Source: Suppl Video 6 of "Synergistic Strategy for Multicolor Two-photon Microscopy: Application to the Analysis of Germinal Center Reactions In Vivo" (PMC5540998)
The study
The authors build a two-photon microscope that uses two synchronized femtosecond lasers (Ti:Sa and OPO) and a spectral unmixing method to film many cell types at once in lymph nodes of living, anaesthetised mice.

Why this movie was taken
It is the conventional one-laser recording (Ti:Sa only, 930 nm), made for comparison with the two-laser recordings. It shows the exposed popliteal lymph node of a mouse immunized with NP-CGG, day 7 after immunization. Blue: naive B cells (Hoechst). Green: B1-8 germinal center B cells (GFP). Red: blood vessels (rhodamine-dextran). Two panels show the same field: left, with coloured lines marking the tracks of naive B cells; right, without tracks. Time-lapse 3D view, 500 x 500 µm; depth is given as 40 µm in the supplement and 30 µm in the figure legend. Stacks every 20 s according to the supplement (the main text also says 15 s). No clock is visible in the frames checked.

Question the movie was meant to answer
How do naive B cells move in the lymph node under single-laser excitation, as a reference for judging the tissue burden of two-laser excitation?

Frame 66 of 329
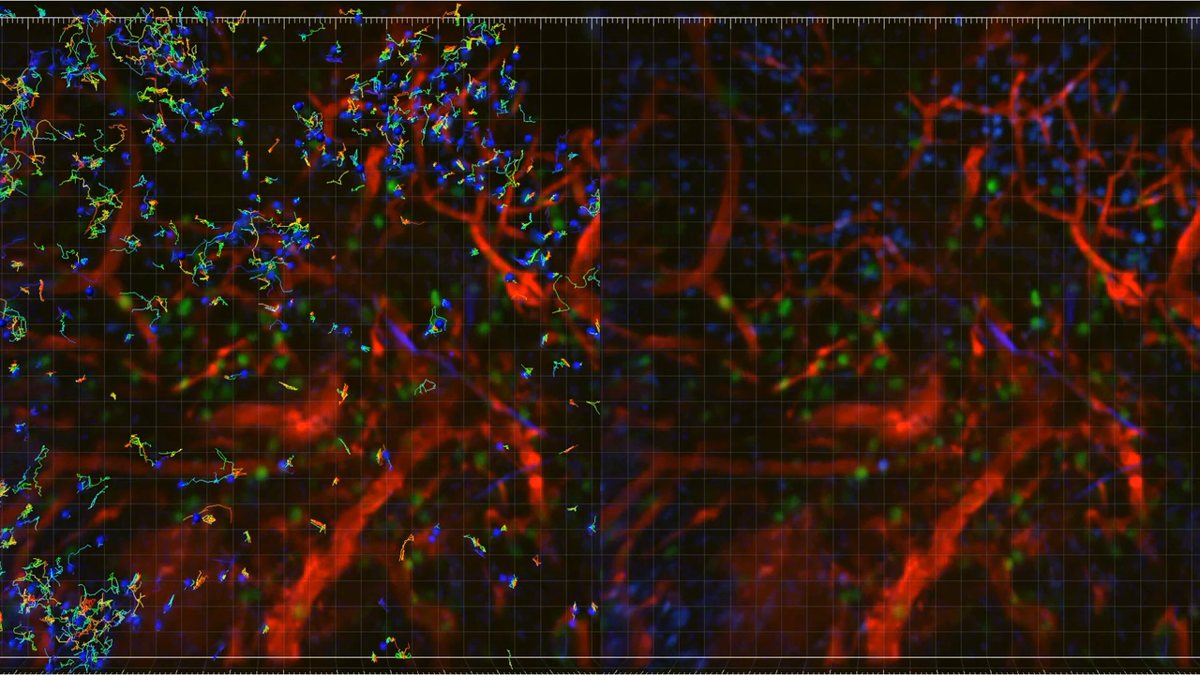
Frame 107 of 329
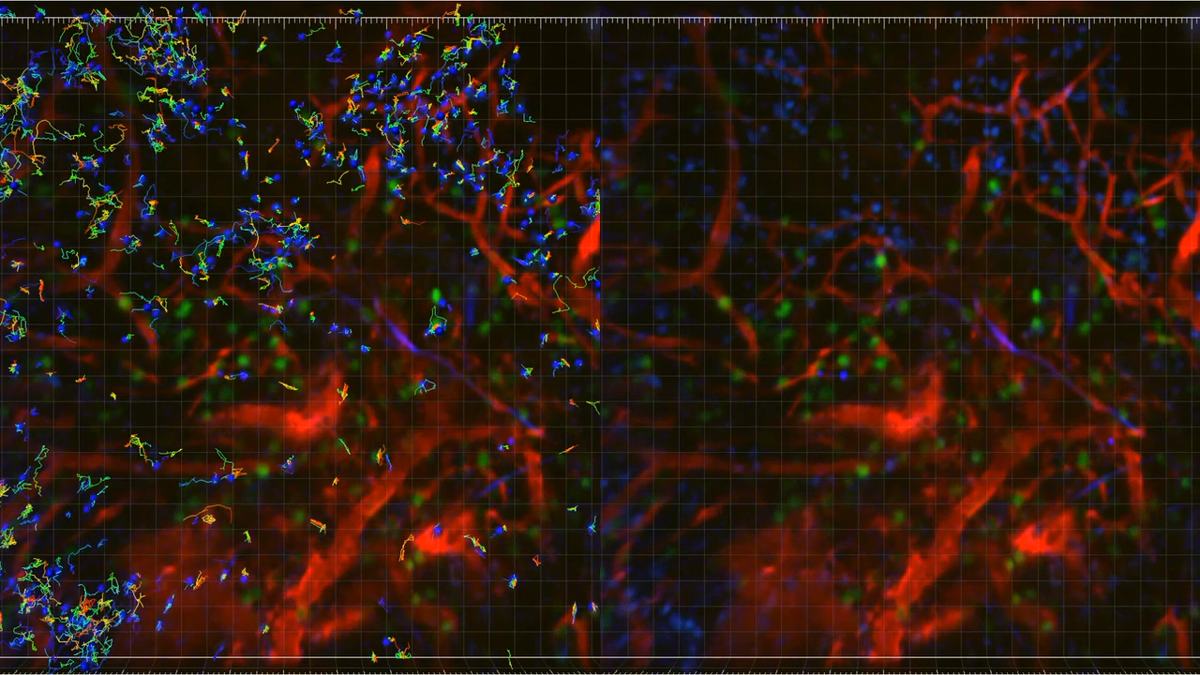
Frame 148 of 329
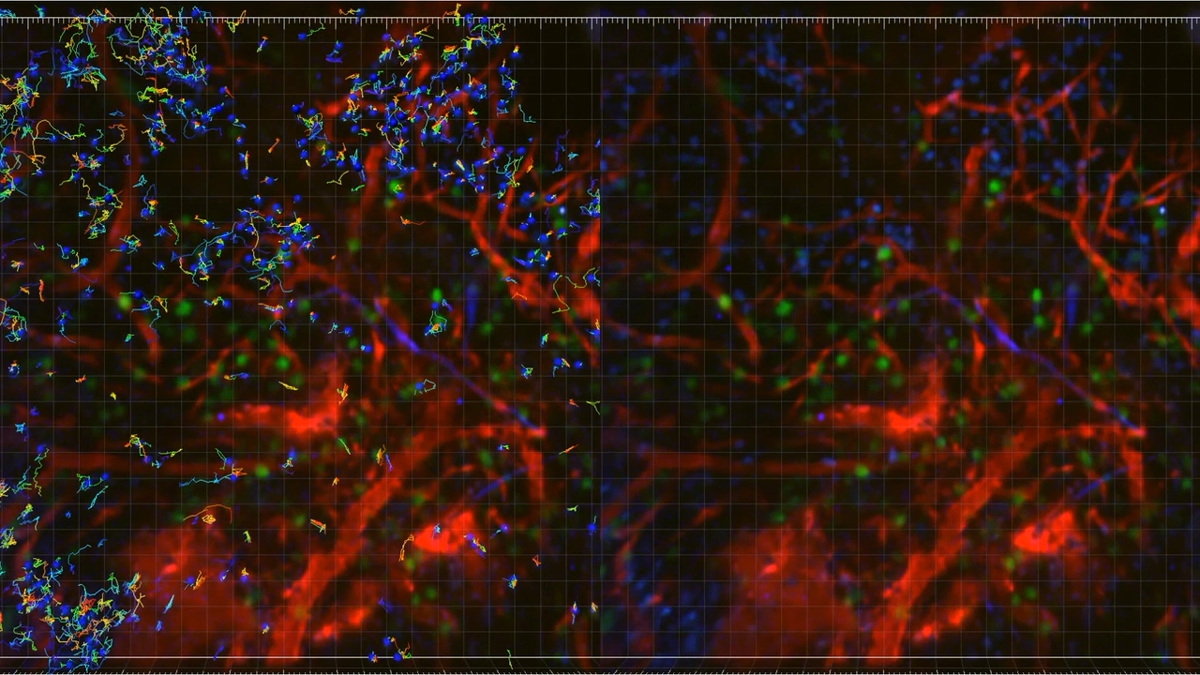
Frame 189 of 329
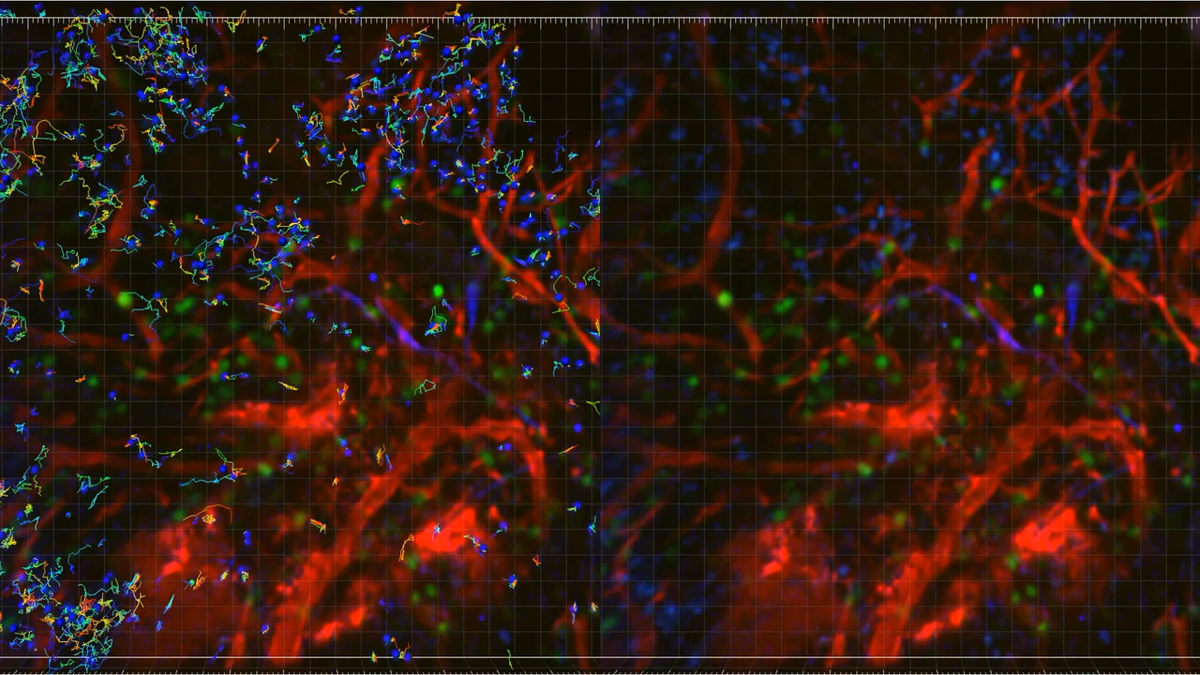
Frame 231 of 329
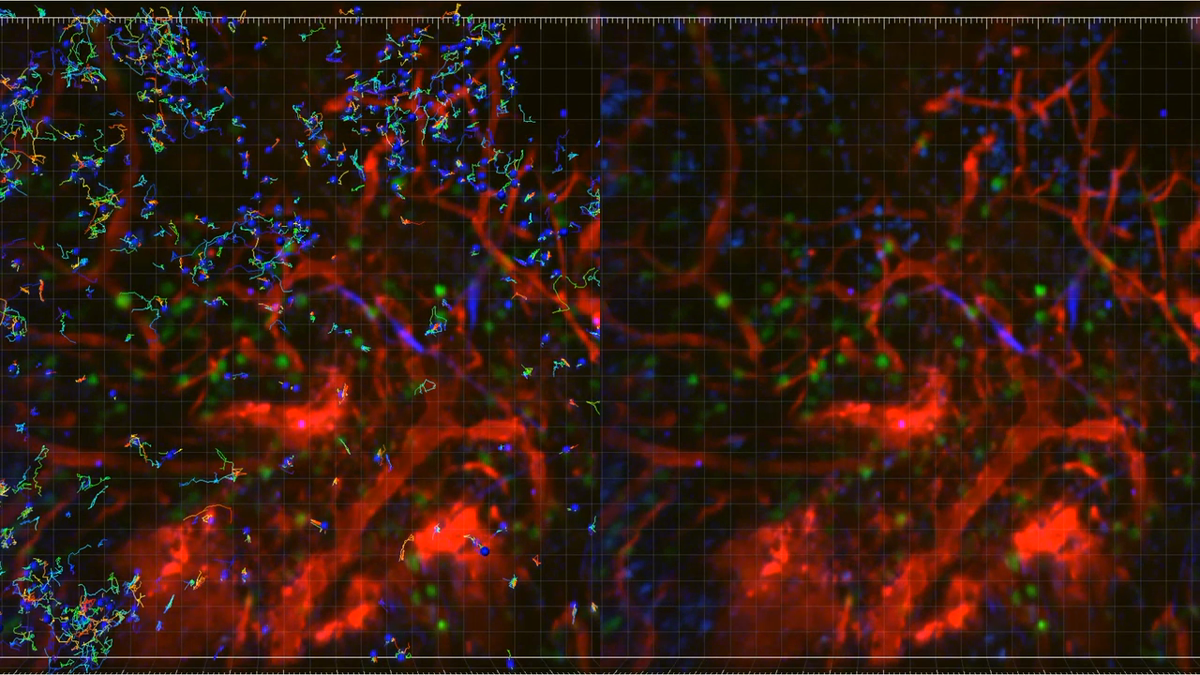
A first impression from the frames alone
A new dextran-filled patch arises beside the trunk and grows one way while neighbouring cells stay in place. Seen: almost nothing is present at frame 66. A smear appears by 75-85, a bright body with dark round gaps by 94-113, and a broad solid patch by 253. Earlier notes measured about 125 to 3,100 µm². The adjacent GFP-positive cells and the trunk stay in view, unlike the flickering capillaries. Inference: plasma dextran is probably accumulating outside the vessels or filling a sinus. In a one-laser reference movie this matters, because the baseline tissue may itself be leaking. Known: immunized nodes have remodelled vessels and sinuses, so a non-laser cause is also plausible.

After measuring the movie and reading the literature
Blood dye pools beside a lymph node vessel
In one movie of one living mouse lymph node, injected blood dye builds up in a new patch beside a large vessel while neighbouring cells stay put, which probably means that the tissue was leaking during the single-laser reference recording, although a slow shift in depth is not ruled out.

This rests on 1 movie of 1 mouse, and the deciding tests (registered z-stacks, endothelial or lymphatic markers, laser-power controls) cannot be run on it. A first test for a spreading front also failed against a null.

What is seen is clear. Beside the large trunk, next to stationary GFP-positive cells, a dark region becomes a solid red body. A faint smear is visible at frame 50; 10% of the rise is reached at frame 71 and half at 104. Area above a fixed threshold goes from zero at frame 66 to 918 µm² at 107 and 3533 µm² at 253, then falls by about a third and stays there. Cell-sized dark gaps sit inside it.

How it fills is less clear. When each pixel is scaled to its own rise, half-rise is about 10 frames later some 35 px from the left end and flat beyond. That fits filling from one side, but also a tilted sheet moving into view. Of 4 patches measured, 2 begin together: A and a strip about 115 µm away beside the same trunk (increment correlation 0.91 in frames 60-130, 9 increments). Later the match drops to 0.60, no better than for distant capillaries (0.58). The other 2 patches follow their own schedules.

Movement in depth is the main rival. A collagen fibre at upper right begins to brighten near the onset, capillaries shift, and a loop vessel fades. Against it, 4 landmarks move one pixel or less during onset, neighbouring GFP keeps its brightness, and non-red channels beside the patch stay as correlated as in other windows. Depth movement is therefore less likely for this patch, but not excluded. A display gain change is excluded because vessels dim while patches brighten.

The best reading, at about 65%, is dextran accumulating outside perfused vessels. Whether it lies in interstitial, perivascular or sinus space is untested, and so is its cause. The patch becoming brighter than the trunk is not explained by simple leakage alone. The two-laser movies (0 of 2, one other mouse, quantum dots) show no comparable gain, which does not show that one laser is worse.

The paper judges tissue burden from B-cell motility. Fig. 7c matches the start of the movie, and neither Fig. 6 nor the supplement or the passages read mention leakage. Local dextran escape in exposed inflamed tissue is known (PMC5976979); only the setting is new. The value is a caution that cell speed alone might miss a failing vessel barrier.

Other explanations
1. Axial drift or tissue deformation bringing an existing, perhaps tilted, structure into the slab (about 28%). For: the vertical collagen fibre at upper right brightens from 76 (frame 60) to 106 (frame 75), the time of onset, and to about 220 late; upper-right Hoechst falls from 129 to 85; capillaries shift 8 px by frame 320; the loop vessel below A fades. The small delay across A could also come from a tilted sheet. The collagen fibre next to A correlates 0.50 with A's increments in frames 60-130, though with only 9 increments and a change of a few grey levels. Against: 4 landmarks move 1 px or less; green and blue near A stay correlated across frames 62-90 (0.87, 0.82), no worse than in other windows; A's increments do not follow the vertical fibre (-0.06 in frames 60-130, 0.22 overall).
2. Perfusion opening in an existing vessel or sprout (about 5%). For: nearby capillaries flicker. Against: a broad angular body with cell-sized gaps does not look like a lumen.
3. Display rescaling or laser power rise (under 1%). Against: vessels and capillaries dim while patches brighten.
4. Dye uptake by macrophages. It could add to the late granular texture and brightness; not separable here.
5. Laser injury as the cause of leakage. Compatible, not testable.

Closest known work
Nearest: PMC5976979 (opened). Two-photon imaging of i.v. Texas Red dextran in exteriorized, fMLP-inflamed cremaster shows local, transient leakage at parts of a vessel, repeated at one site. Same: local dextran escape seen live in exposed inflamed tissue. Differs: muscle, chemical trigger, and dye that spread and became undetectable. What is left as new is only the setting: an immunized node in a single-laser reference movie, with a patch that persists and a second that starts with it.
PMC9715433 (opened): popliteal node imaged for 2-3 h with i.v. dextran (500 kD or 2 MD) as HEV lumen label; defines a perivascular channel. The passages found report no dextran filling of it.
PMC8487881 (opened in part): review noting limited leakage during lymphocyte passage through HEVs; it cites an eLife 2019 study on S1P and lymph-node vascular integrity, not opened.
No closer report in ten searches of openly licensed titles and abstracts; this is weak evidence of absence.

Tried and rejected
- Spreading front from fixed-threshold arrival times: withdrawn. A brighten-in-place null gives the same correlation (0.62 versus 0.68; partial 0.55 versus 0.53). Only the smaller normalised delay is kept.
- A and B rising in step throughout: narrowed to the onset. After frame 130 the correlation is 0.60, close to the capillaries' 0.58.
- Display gain as the cause: rejected, vessels dim while patches brighten; but the late core is clipped.
- Lateral drift at onset: rejected for 4 landmarks. Tracking of the thin collagen fibre beside A was erratic (up to 12 px) and is not relied on after frame 148.
- One-way growth to the end of the movie: rejected.
- First whole-movie registration ran out of memory; replaced with template tracking.
- A pixel-level 'new red' fraction did not separate the main movie (5%) from the others (1-4%). A coarse-scale version did (8,836 versus at most 1,379 µm²), with the tracer and mouse caveat.
- Patch C and whole-panel values at frames 10-57 are contaminated by the caption and not used as baselines.
- Minutes are not claimed: image changes suggest about 120 stacks, the video interpolates, and the paper gives both 15 and 20 s.

